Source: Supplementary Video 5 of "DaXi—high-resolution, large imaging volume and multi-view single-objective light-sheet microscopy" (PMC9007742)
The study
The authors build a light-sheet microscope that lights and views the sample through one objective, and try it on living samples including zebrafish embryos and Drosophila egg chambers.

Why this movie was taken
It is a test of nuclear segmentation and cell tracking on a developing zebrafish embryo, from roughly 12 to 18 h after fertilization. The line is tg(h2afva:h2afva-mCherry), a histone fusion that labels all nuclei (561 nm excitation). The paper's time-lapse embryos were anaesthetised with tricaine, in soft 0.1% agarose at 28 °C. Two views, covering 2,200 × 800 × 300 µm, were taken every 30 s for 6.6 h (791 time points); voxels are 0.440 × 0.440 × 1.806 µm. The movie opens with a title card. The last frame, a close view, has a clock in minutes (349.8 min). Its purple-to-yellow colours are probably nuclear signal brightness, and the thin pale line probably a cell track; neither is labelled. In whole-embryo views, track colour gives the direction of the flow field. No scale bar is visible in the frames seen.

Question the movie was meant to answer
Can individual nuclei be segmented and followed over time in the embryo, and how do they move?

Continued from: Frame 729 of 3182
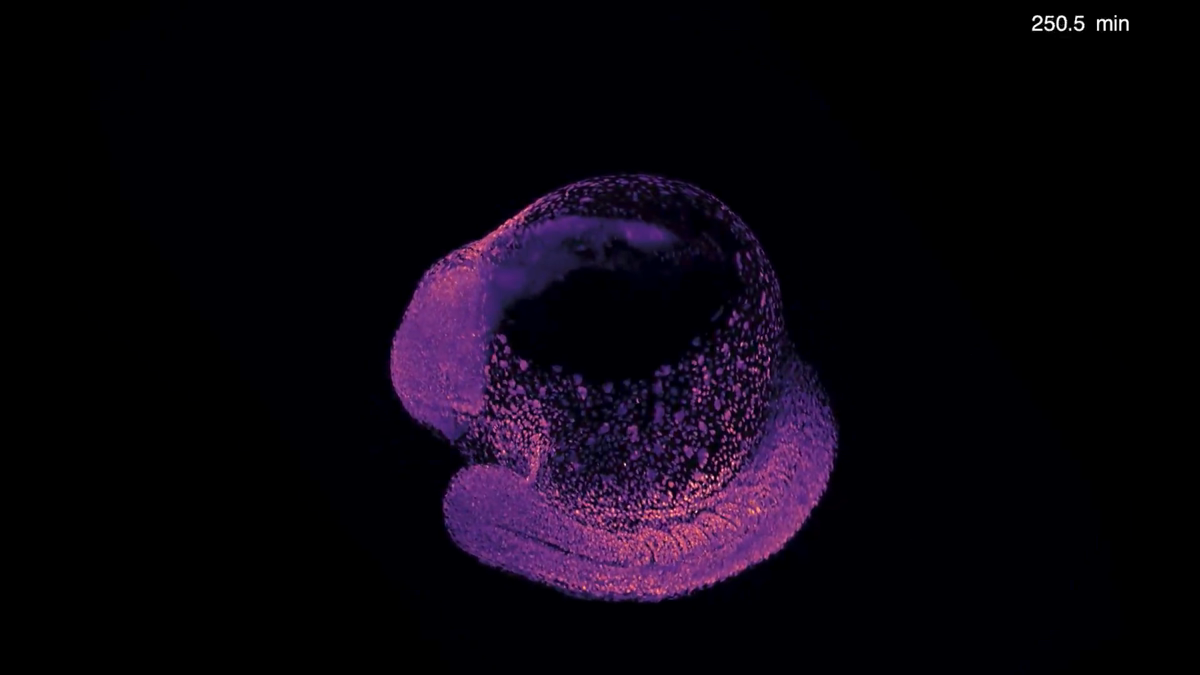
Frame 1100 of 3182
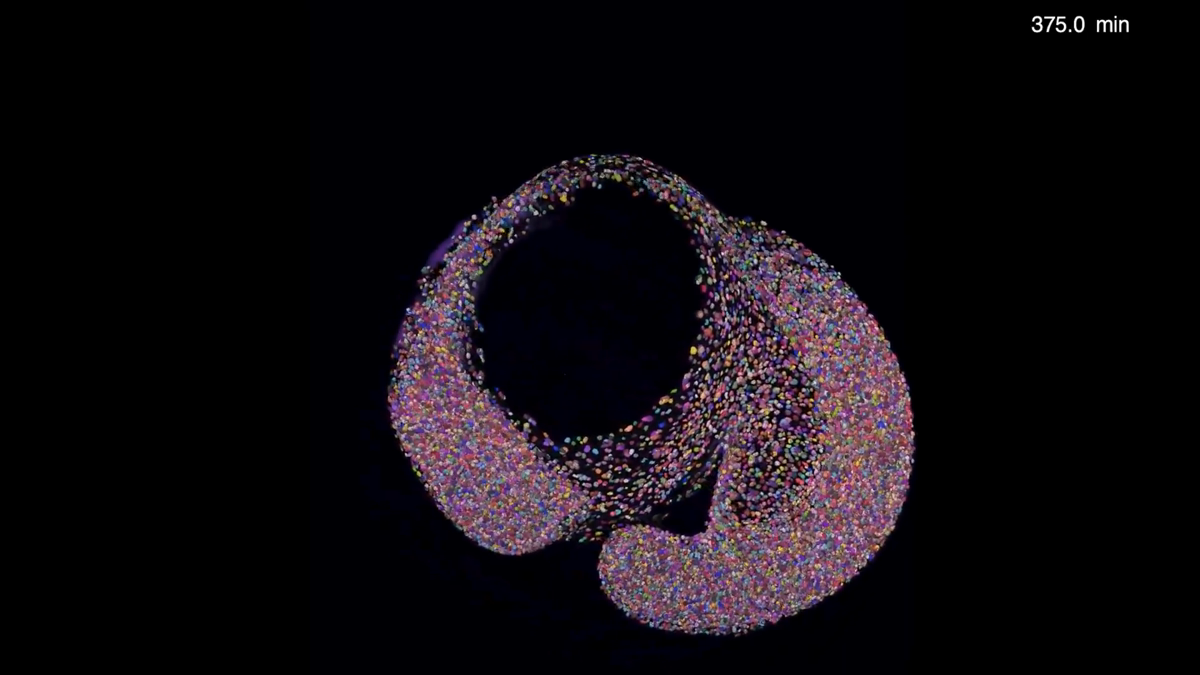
The tail lifts off the yolk as the axis lengthens over about two hours, to roughly 18 h. A notch opens between tail and yolk, and in the steeply turned view the tail tip seems almost to meet the head. The dense column of nuclei at their junction stretches into a slanting ridge, which supports an ectodermal fold. The ridge may also mark where the yolk extension begins, since it forms at about this age in other embryos.

By about 340 min, nested curved clefts divide the anterior trunk, suggesting somites maturing toward chevrons. About four new pairs are expected, but the changing view prevents a count.

At 375 min development is held still and the view swings back, and a clear gap opens between tail tip and head. The near-contact was therefore largely perspective, and the apparent retreat is not movement. Individually segmented nuclei now span yolk surface, trunk, tail and head, but hazy tissue at the head margin stays unlabelled. These labels identify objects, not cell types or tracks, and hide the somite clefts; accuracy in crowded tissue remains unproven.

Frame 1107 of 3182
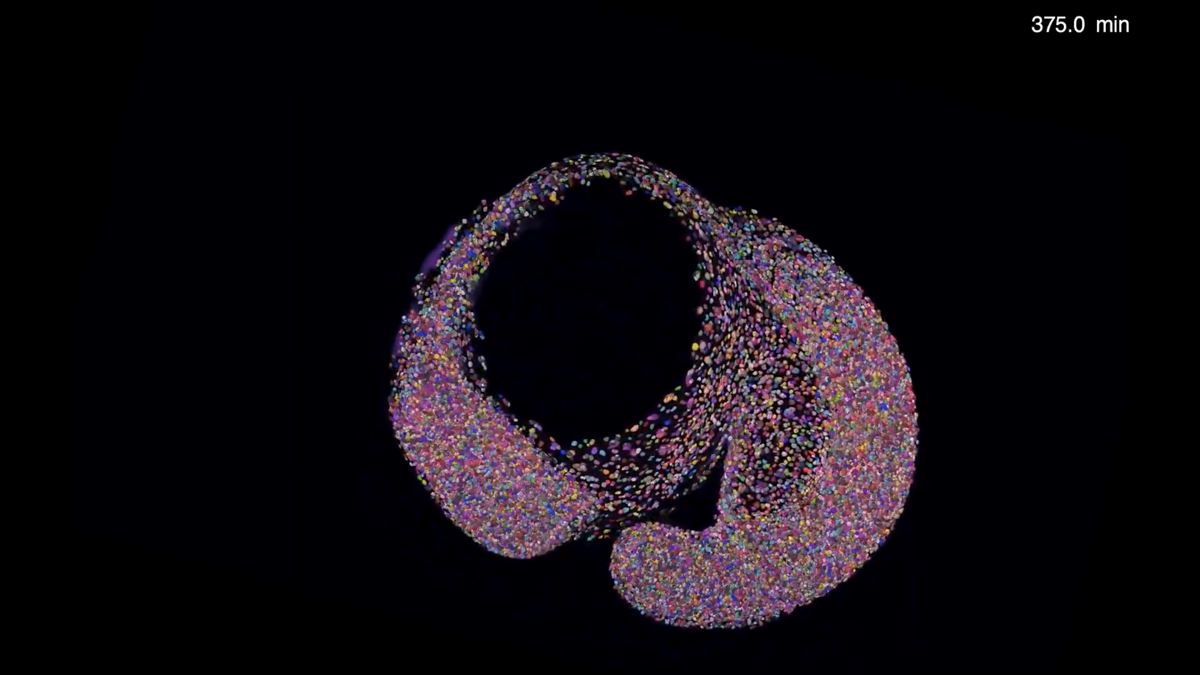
The embryo is not developing here: the clock stays at 375.0 min while the view turns, so the tail tip's slight retreat from the head and the narrowing notch are perspective, not a reversal of extension.

The turning view does help show the anatomy. The slanting ridge runs up from the notch and divides two sparse sheets of nuclei. Those toward the yolk ball look slender and lie along its rim, while those toward the trunk look rounder and more evenly spaced. This fits the ridge as a fold between the yolk ball and a forming yolk extension, with surface cells perhaps stretched around the ball, though foreshortening on a curved surface could also make nuclei look slender.

The nucleus-free yolk centre is probably outside the imaged depth, since epiboly should already have covered it. Sparse nuclei stay individually distinct, whereas in the trunk and tail crowding hides whether neighbours have been merged or split.

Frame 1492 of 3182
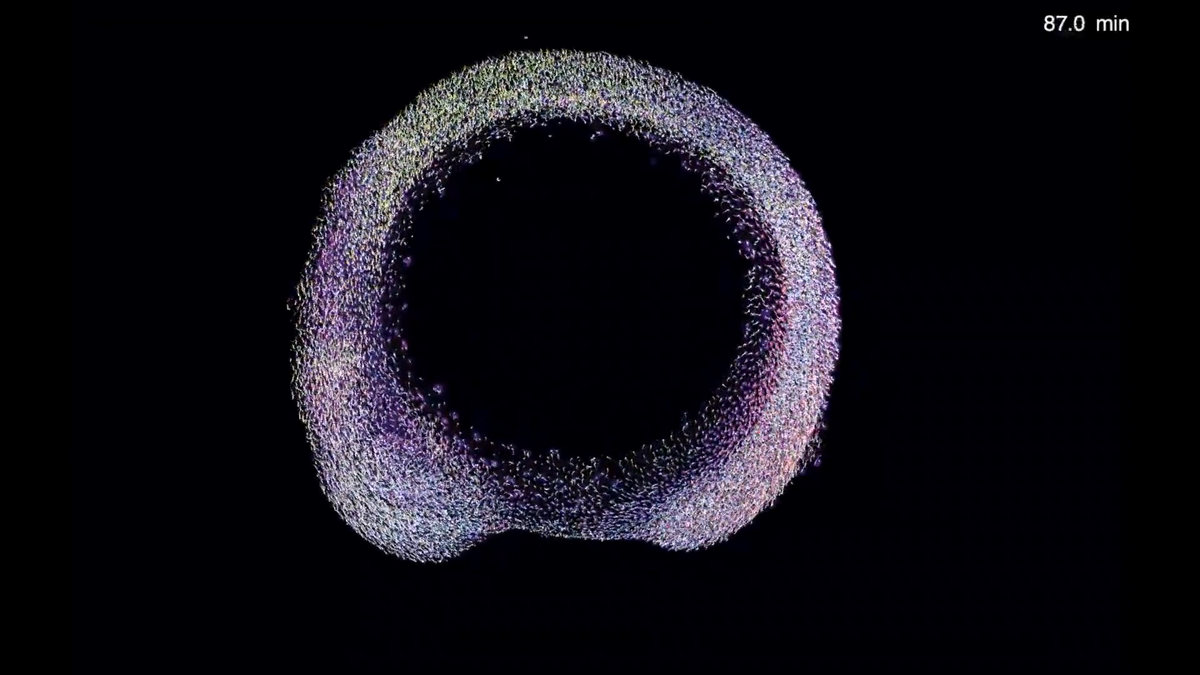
The embryo is replayed from the start of the recording: its tail shortens and the notch closes only because the clock runs backward, before development resumes with nuclear tracks. Between 24 and 87 min, roughly 12.5 to 13.5 h, the tail end changes from a thin taper to a blunt mound and the gap to the head narrows relative to the embryo's width. The whole ring's enlargement is magnification, but this change in shape supports tailbud growth, probably from convergence and continued production of trunk progenitors.

The tracks add that neighbouring nuclei often move together while regions differ: head, dorsal trunk and tail flow in different directions, and the dorsal flow changes over this hour. Coordinated tissue deformation would produce this, although rotation around the curved yolk could also vary direction by region. Near the tail many streaks run along the axis, as extension predicts. Overlapping tracks hide individual intercalations and divisions, so tracking accuracy in dense tissue remains untested.

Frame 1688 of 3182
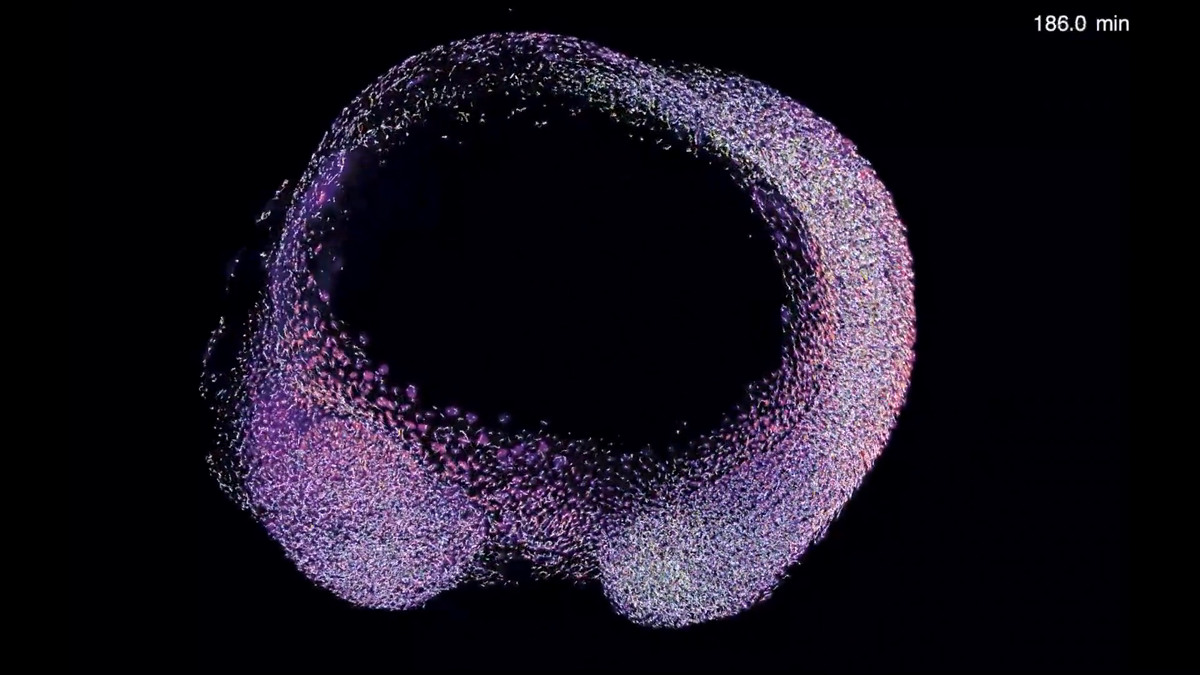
The tail end builds into a rounded tailbud and extends toward the head between about 13.5 and 15 h. Relative to embryo width, the gap between them shrinks by roughly a quarter to a third, so magnification alone cannot explain it. Tracks flanking the posterior trunk often run along the axis, while those in the bud look shorter and more mixed in direction. This fits other zebrafish work, in which progenitors move in a disorderly, fluid-like zone before joining firmer, more ordered tissue (PMC12633790), although overlapping tracks could also look disordered.

Between about 93 and 105 min, long parallel tracks appear along the head and anterior trunk, but much less toward the tail, and they shorten by 120 min. Over the same time the dorsal edge of the embryo sinks and the dense trunk behind the head starts thinning to sparse nuclei. Such a brief, shared movement supports the earlier reading that this region rolled or shifted out of the imaged depth, rather than losing cells or converging. The oval in the head also becomes distinct afterward, so its appearance still cannot be credited to optic growth alone.

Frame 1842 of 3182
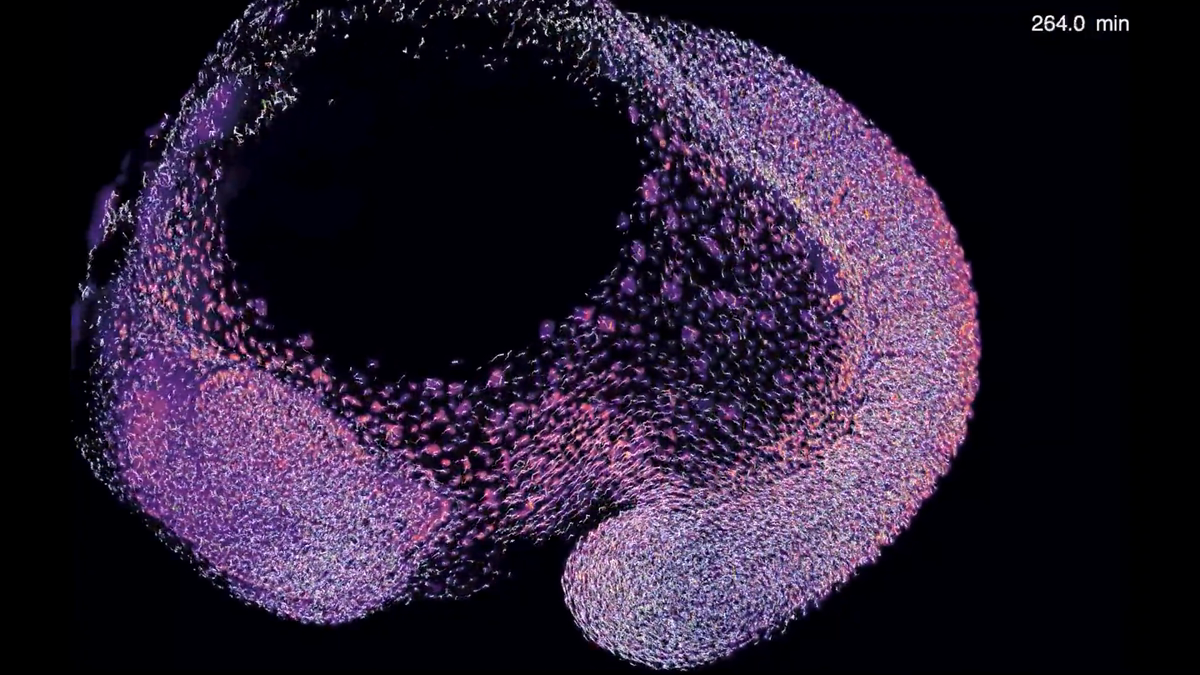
The tail is changing from a mound on the yolk into a free lobe between about 15 and 16.5 h, the notch beneath it opening mainly after 225 min. Relative to embryo width, the gap to the head narrows only slightly, so much of the lobe's growth is probably lifting and lengthening rather than sliding around the yolk.

Small nuclei on the yolk beside the notch carry parallel tracks that curve together toward the tail base. This is probably surface ectoderm drawn along as the tail extends, and it fits the earlier idea of a stretched fold there.

Nuclei fill the yolk beside the trunk chiefly after 237 min, yet many there have short tracks and no clear stream points into the dark area. That favours nuclei rising into the imaged depth over migration, while large nuclei among the smaller ones fit a syncytial layer beneath surface cells.

Somite clefts become clearer along the outer trunk, but tracks hide any count.

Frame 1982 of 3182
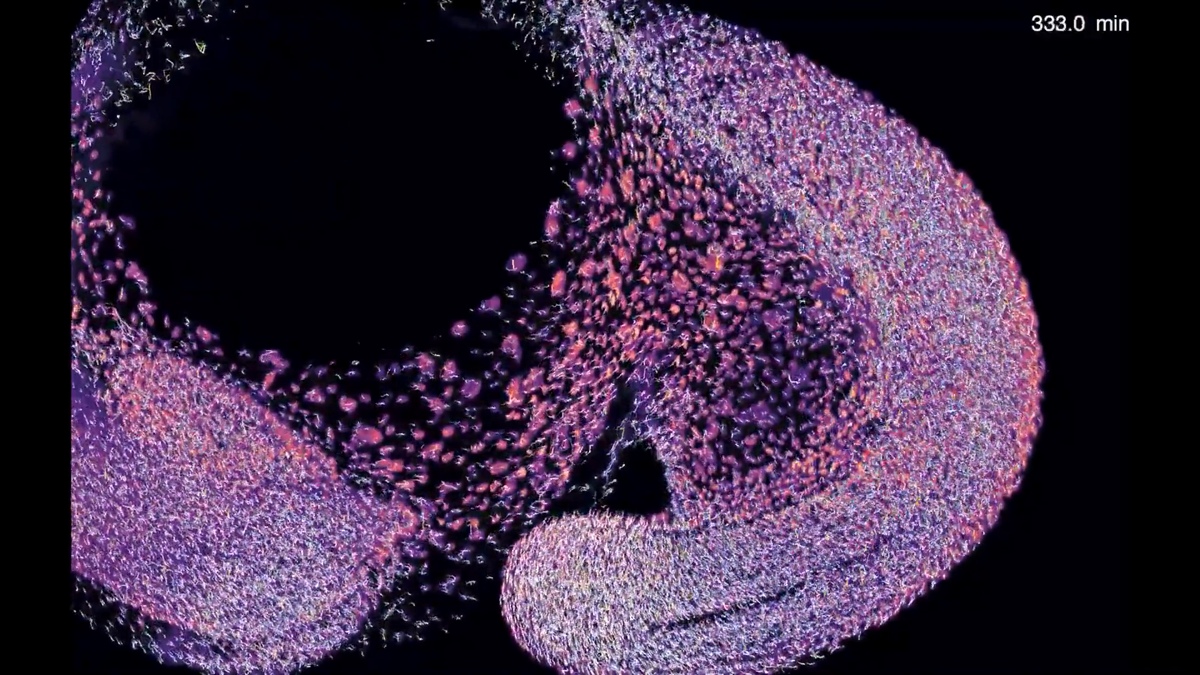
The embryo is freeing its tail and probably constricting its yolk between about 16.4 and 17.6 h. The notch opens slowly until about 297 min, then deepens into a wedge between the tail base, the yolk ball and the tissue under the trunk. Allowing for magnification, the gap from tail tip to head shrinks by roughly a third, so lengthening continues.

Nuclei beside the notch, whose tracks first curve toward the tail base, become gathered in a narrow band running up from the wedge's apex. This supports the earlier reading of a fold where the yolk extension pinches from the ball, probably as surface ectoderm is drawn inward. A few tracks cross the opening, perhaps from a remaining thin sheet of cells.

From about 288 min, narrow nucleus-poor seams sharpen along the tail, consistent with a notochord or neural rod separating from paraxial mesoderm. Nuclei at the front of the yolk disappear at the view's edge, so their loss is not cell death.

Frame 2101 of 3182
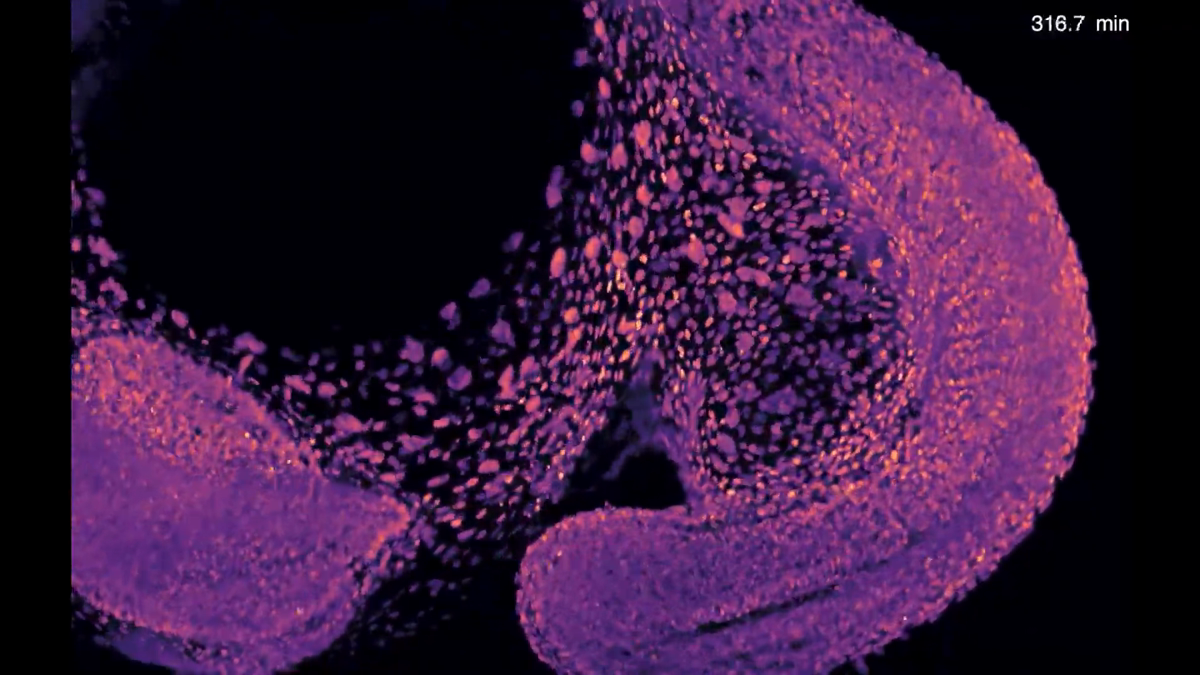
The embryo keeps lengthening its tail and deepening the fold beneath it from about 17.6 to 18.2 h. The tail tip creeps steadily toward the head as the notch grows into a taller, steeper wedge. The clock then runs back to 316.7 min, so the tail's later retreat and the shallower notch are replayed earlier stages, not recoil.

With tracks removed, a faint strand of signal spans the notch, supporting the thin bridging tissue inferred from the few tracks there. Slender nuclei lining the notch's yolk side slant along it, as expected if surface ectoderm is stretched or folded inward. Beside the trunk, large, irregular nuclei stand out among small, compact ones, strengthening the reading of yolk syncytial nuclei beneath surface cells.

Transverse rows of nuclei in the outer trunk at 316.7 min probably reflect somites, which the tracks had largely hidden. The brightest small nuclei could be condensed or merely shallow; without visible daughter separation, they cannot be called mitoses.

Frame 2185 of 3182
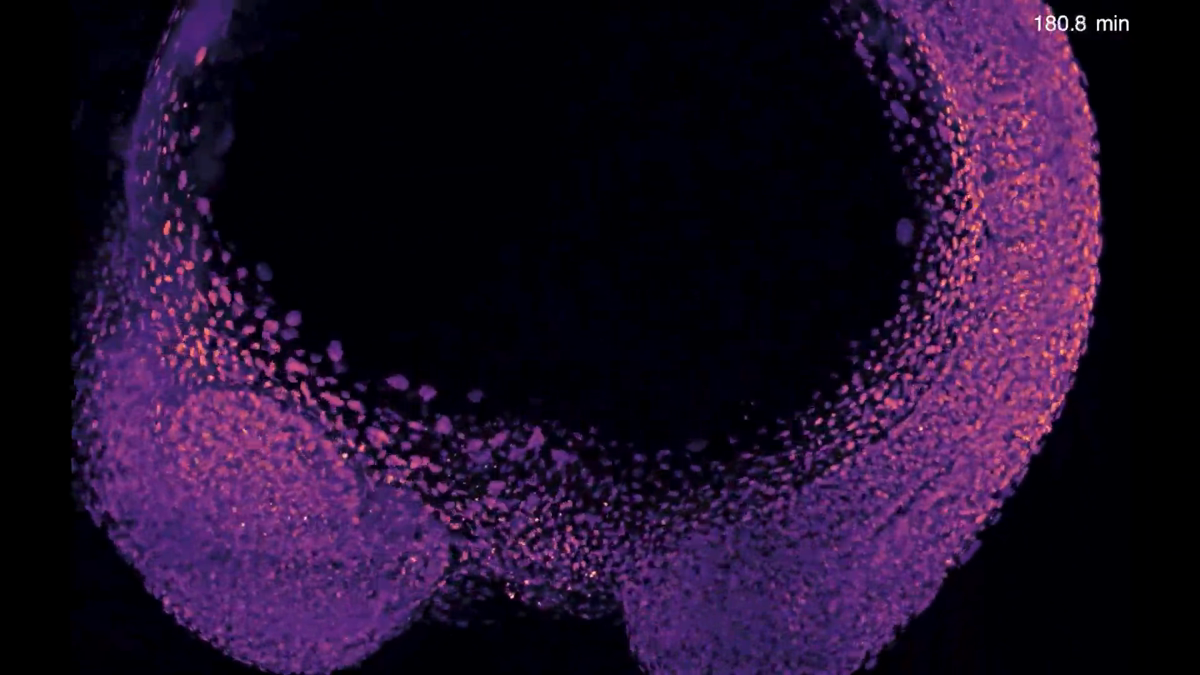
The embryo is not regressing: the clock runs back from 316.7 to 180.8 min, so the shortening tail and closing notch are earlier development. Read forward, from about 15 to 17.3 h, the tailbud lifts from a blunt mound into a free lobe, and the notch opens chiefly after 249 min.

Without tracks, somite formation is easier to follow. Faint transverse rows in the outer trunk at 181 min become clear clefts by 200 min. Rounded blocks then reach farther toward the tail by 229 to 268 min, as expected if boundaries form from head to tail. Later fading probably reflects changing depth, and slight trunk rotation prevents a count.

Nuclei cover the yolk beside the trunk mainly between 200 and 249 min, appearing dim before brightening, which supports their rolling into the imaged depth. Large nuclei often lie farthest into the dark yolk, ahead of the small ones. An inner yolk syncytial layer beneath surface cells would look like this, because a slice through a dome cuts its inner layer nearer the centre.

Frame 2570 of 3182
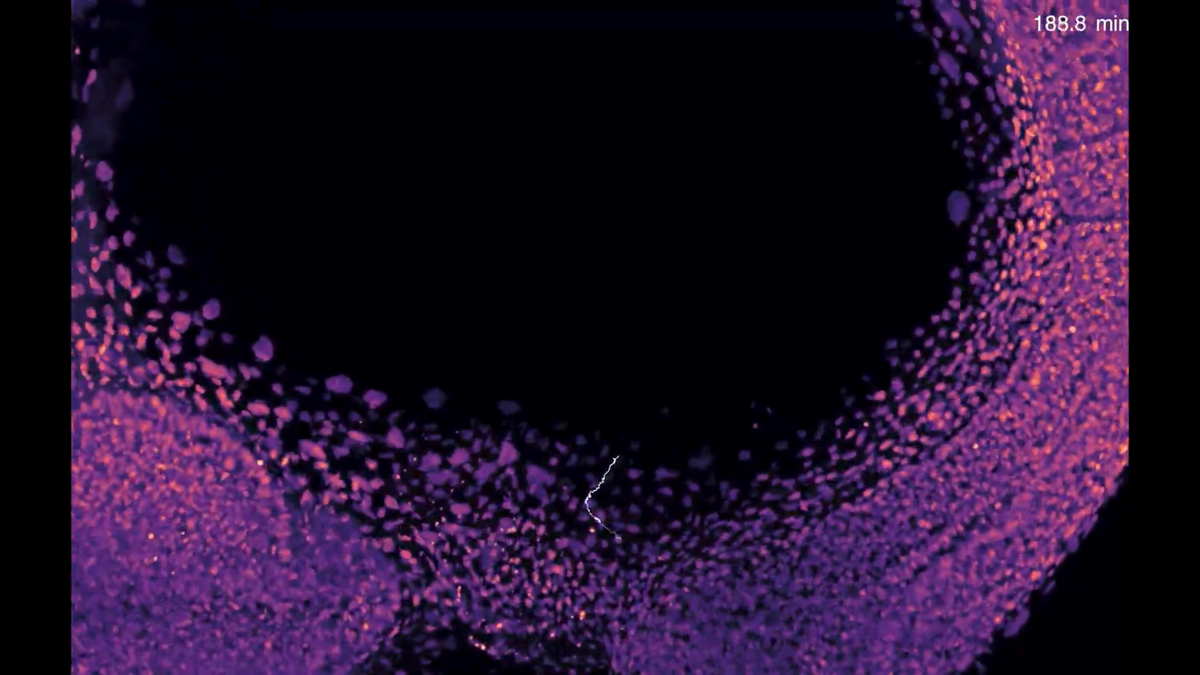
A single cell is now traced as the tail forms, and its path bends sharply, partly because the tissue around it changes direction. The clock first runs back to about 73 min, then forward to 189 min. From about 77 to 93 min the cell beside the tailbud moves headward along the yolk margin, as the advancing tail could push or carry it, and it then pauses for roughly ten minutes. From about 105 min it curves toward the yolk centre, and after about 135 min it also turns trunkward.

Its neighbours make the same switch from headward to trunkward drift, so tissue deformation or rolling probably supplies that part. They move much less toward the yolk centre, however, and between about 109 and 202 min the cell gains some four nuclear widths on them in that direction. It may therefore slide over or between them, unless the tracker passed from one nucleus to another.

The path to 189 min covers only about ten nuclear widths in 110 min, so the average 30 s step is far below one nucleus, as tracking requires. Its fine zigzags may be segmentation jitter. No branch marks a division.

This path qualifies my earlier preference for nuclei simply rising into depth: some sideways displacement also occurs. Large nuclei bulging from the outer trunk margin probably belong to periderm.

